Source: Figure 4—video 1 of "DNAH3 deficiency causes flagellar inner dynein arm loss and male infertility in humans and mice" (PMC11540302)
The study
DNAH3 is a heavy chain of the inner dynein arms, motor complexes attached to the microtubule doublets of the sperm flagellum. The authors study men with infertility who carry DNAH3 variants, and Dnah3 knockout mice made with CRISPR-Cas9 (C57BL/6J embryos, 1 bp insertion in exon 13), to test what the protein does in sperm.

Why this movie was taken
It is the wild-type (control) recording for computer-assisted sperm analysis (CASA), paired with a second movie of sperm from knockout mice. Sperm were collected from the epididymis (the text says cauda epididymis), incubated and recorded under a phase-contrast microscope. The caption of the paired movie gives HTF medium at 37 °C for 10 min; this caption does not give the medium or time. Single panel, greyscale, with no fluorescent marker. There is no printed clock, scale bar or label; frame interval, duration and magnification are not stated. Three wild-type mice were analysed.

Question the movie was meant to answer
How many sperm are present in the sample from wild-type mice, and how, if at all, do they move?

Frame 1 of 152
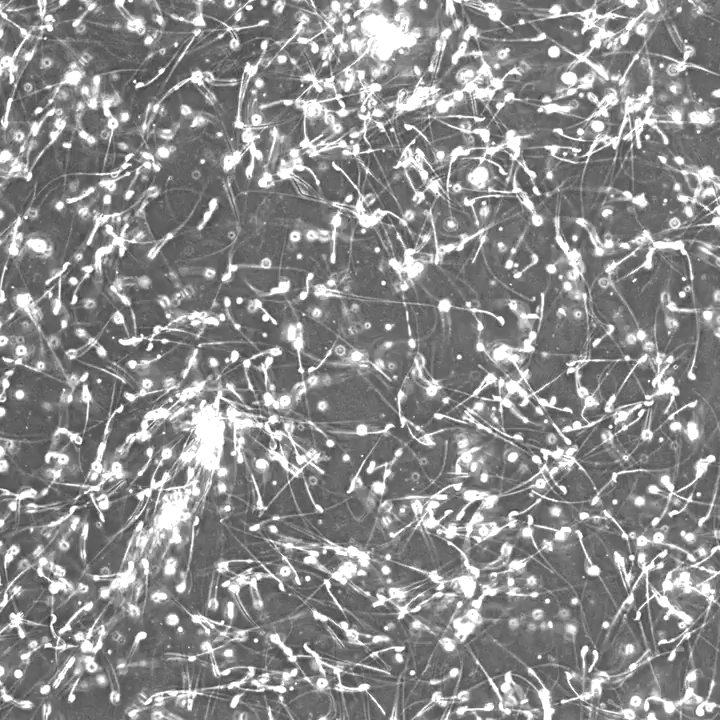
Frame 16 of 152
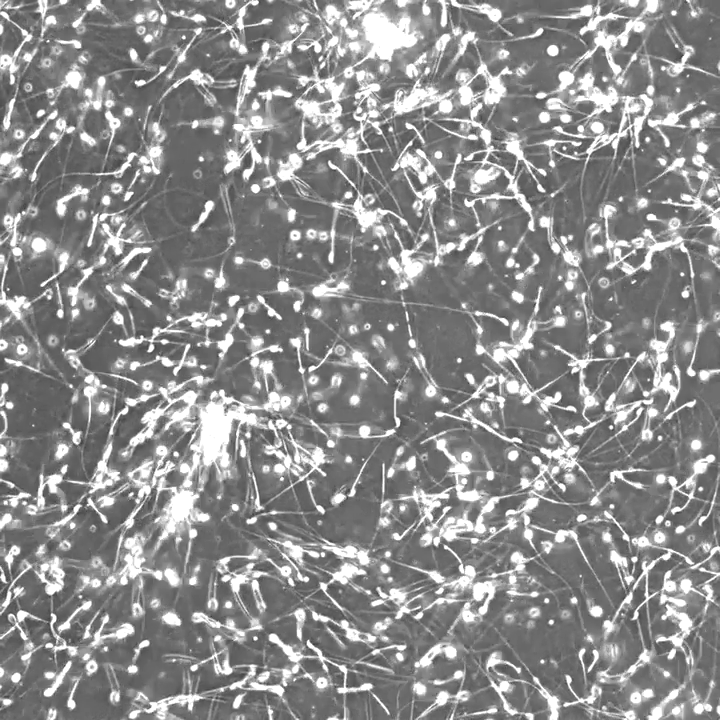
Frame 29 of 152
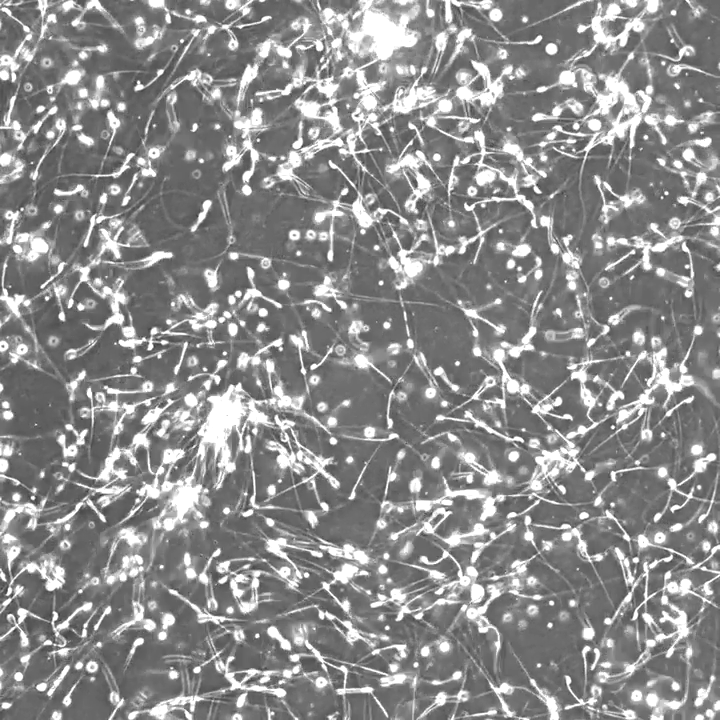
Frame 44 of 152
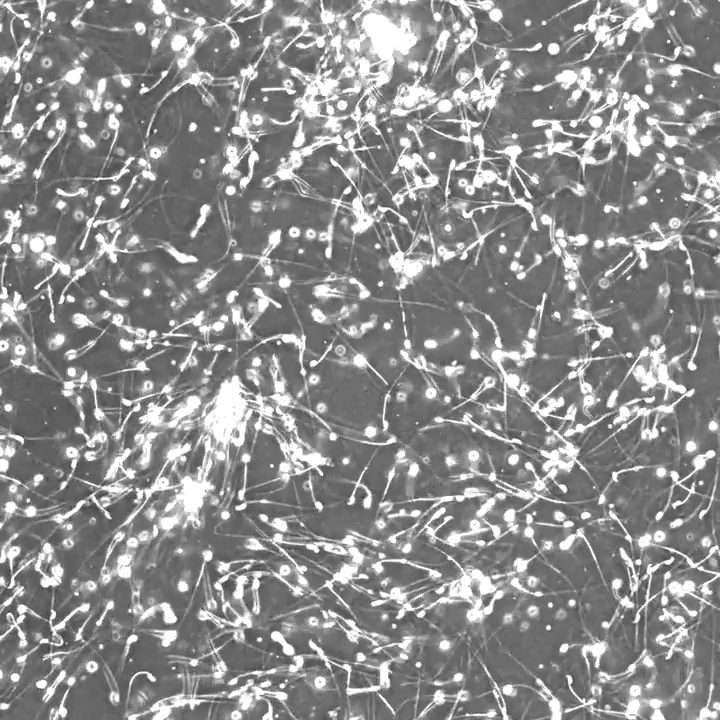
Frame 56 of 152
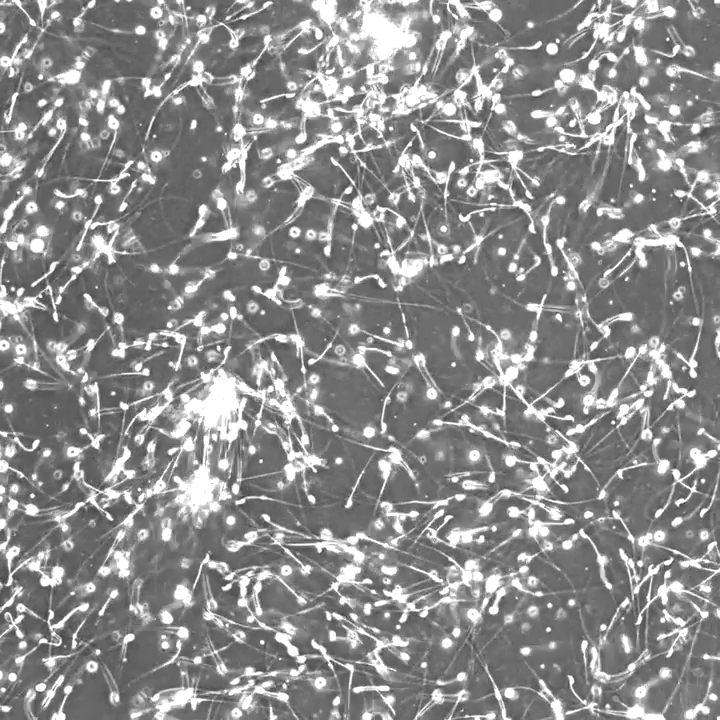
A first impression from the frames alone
The smaller mass follows the track already taken by the large core, like a trailer behind a tractor. Seen: the smaller mass moves over ground the large core has already crossed. By about frame 115 it lies close to where the large core began in frame 1. By frame 152 it lies close to where the core was near frame 81. The gap between them stays nearly constant while the pair turns, and strands bridge the gap in most sampled frames. Inference: one linked object with a leader and a towed or following rear explains this more easily than two clumps drifting side by side. The notes record shared travel and turning, but not path-following. Positions were judged by eye on the contact sheets, so small corner-cutting by the follower cannot be excluded.

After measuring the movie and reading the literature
Two sperm clumps travel as one linked pair
In one wild-type mouse sperm movie, one pair of clumps travels together at a nearly fixed spacing while turning 55 degrees, and the rear clump ends up on ground the front one had covered, but the movie cannot tell whether it is towed or is the back half of one turning body.

Evidence: one moving pair of clumps in one wild-type movie. Two tests come first. A bridge cut, which would prove the link, cannot be done on a recording. And a one-piece body turning at a steady rate, my preferred model, failed when trained on the first half: it missed the second half by 14-18 px.

What is seen: I tracked both cores through 122 unique frames. The positions the first reader gave are right. The rear core is 3.9 px from the front core's start at frame 115, and 7.2 px from its frame-81 position at frame 152. Spacing is 90.3 +/- 3.3 px while the link turns 55 degrees. The strip between is brighter than its sides in 80% of frames. A third clump and the far field stay put, so drift is excluded.

The 'same track' claim must be narrowed. The recorded paths overlap in only 37 of 122 frames, and there the rear core cuts inside the front's bulge by up to 9.7 px. Earlier frames cannot test it.

Is it one linked object? Probably. Independent travel at constant velocity misses the second half by 38 px and copying the front's velocity by 34-38 px; linked models miss by 6-18 px. Against this, the speed correlation of 0.66 drops to 0.18 after detrending, no better than shifted controls, so tight mechanical coupling is not shown.

Is it a trailer? Undecided. A tow from the front core's centre fails: the rear moves to the same side of the link in 10 of 10 blocks, and the model ends 27 px off. But a tow hitched behind the front core, fitted on the first half, predicts the second half to 7.3 px (6.7-11.9 across settings). It still turns too little, and predicts an overlap distance of 8-20 px against 3.3 px. The turning body does as well (6-9 px) only if training starts near frame 26 or 39, a post hoc choice. Tail strands trail behind both clumps, so the rear may push, but beats were not resolved.

The knockout movie shows no moving clump: 96 of 100 tiles moved less than 2 px. The source paper's passages and the three figures opened do not mention or plot the pair. Moving sperm groups are known in house mice, and front heads dragging the rest are described in chicken bundles. What is left is the kinematics of one two-lobed pair, a modest new case of a known kind.

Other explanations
1. Trailer with the hitch behind the front core on its heading (the first reader's idea, refined), about 40% (counted within the 85%). For: hitch fitted on the first half, 40 px back, gives second-half rms 7.3 px with no refit (6.7-11.9 across trackers and heading smoothing); full-run rms about 8 px. Against: ends at 105-113 deg, not 120; end error 14-19 px; predicted overlap distance 8-20 px, not 3.3; hitch position depends on smoothing (10-50 px).
2. Trailer towed from the front core's centre: about 3%. Full-run rms 17.9 px, end error 27 px, 103 deg; second half 12-14 px. In 10 of 10 twelve-frame blocks the rear moves to the same side of the link, where this model allows no sideways motion. Yet in the second half it beats the dumbbell trained on the whole first half.
3. Rear pushes a passive front: about 2%; errors 6-16 px per window.
4. Unlinked clumps on similar courses: about 10%. For: n=1; speed correlation 0.66 has no clear lag and falls to 0.18 after detrending, within the range of shifted controls (-0.48 to 0.36), so no fast mechanical coupling is shown. Against: spacing and shared turn.
5. Active path-following along a track: about 3%. For: overlap tighter than both models. Against: corner-cutting, short overlap.
6. Stage drift: excluded.

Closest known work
NEAREST: PMC1764683 (opened by passages): house-mouse cauda sperm form groups in vitro, slower than single cells, lasting at most 10 min. Same: species, source, moving groups. Left as new: kinematics of one two-lobed clump pair.
PMC9338266 (passages): chicken bundles whose front free heads drag the rest, some rear heads also acting; bundles join. Same: towing idea, linked bundles. Differs: species, thread shape, no path test in passages read.
PMC4123693 (passages): deer-mouse aggregates; asymmetric ones fast and straight, star-shaped ones slow. Differs: small single aggregates.
PMC11584178 (passages): C57BL/6 sperm in the tract; linked sperm rare (3 cases), clusters sometimes move together. Differs: no coupled clumps.
PMC7463926 (passages): bovine head-to-head agglutinates stay motile; no paired kinematics in passages read.
PMC8471468 (passages): Peromyscus hook shape and aggregation; no path test in passages read.

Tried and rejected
Rejected: centre-hitched tow as full-run model, translation without turning (rms 48 px), push from behind, fixed delay, constant-velocity drift. Weakened: steadily turning dumbbell (in-sample rms 6.6 px; second half 14-18 px when trained on the whole first half). Inconclusive: core orientation (rear core 31-171 deg late) and detrended speed coupling. Failed: first tracking script returned nothing; wrong start for the upper clump in a check, replaced in a check. No um/s given: no scale or clock.

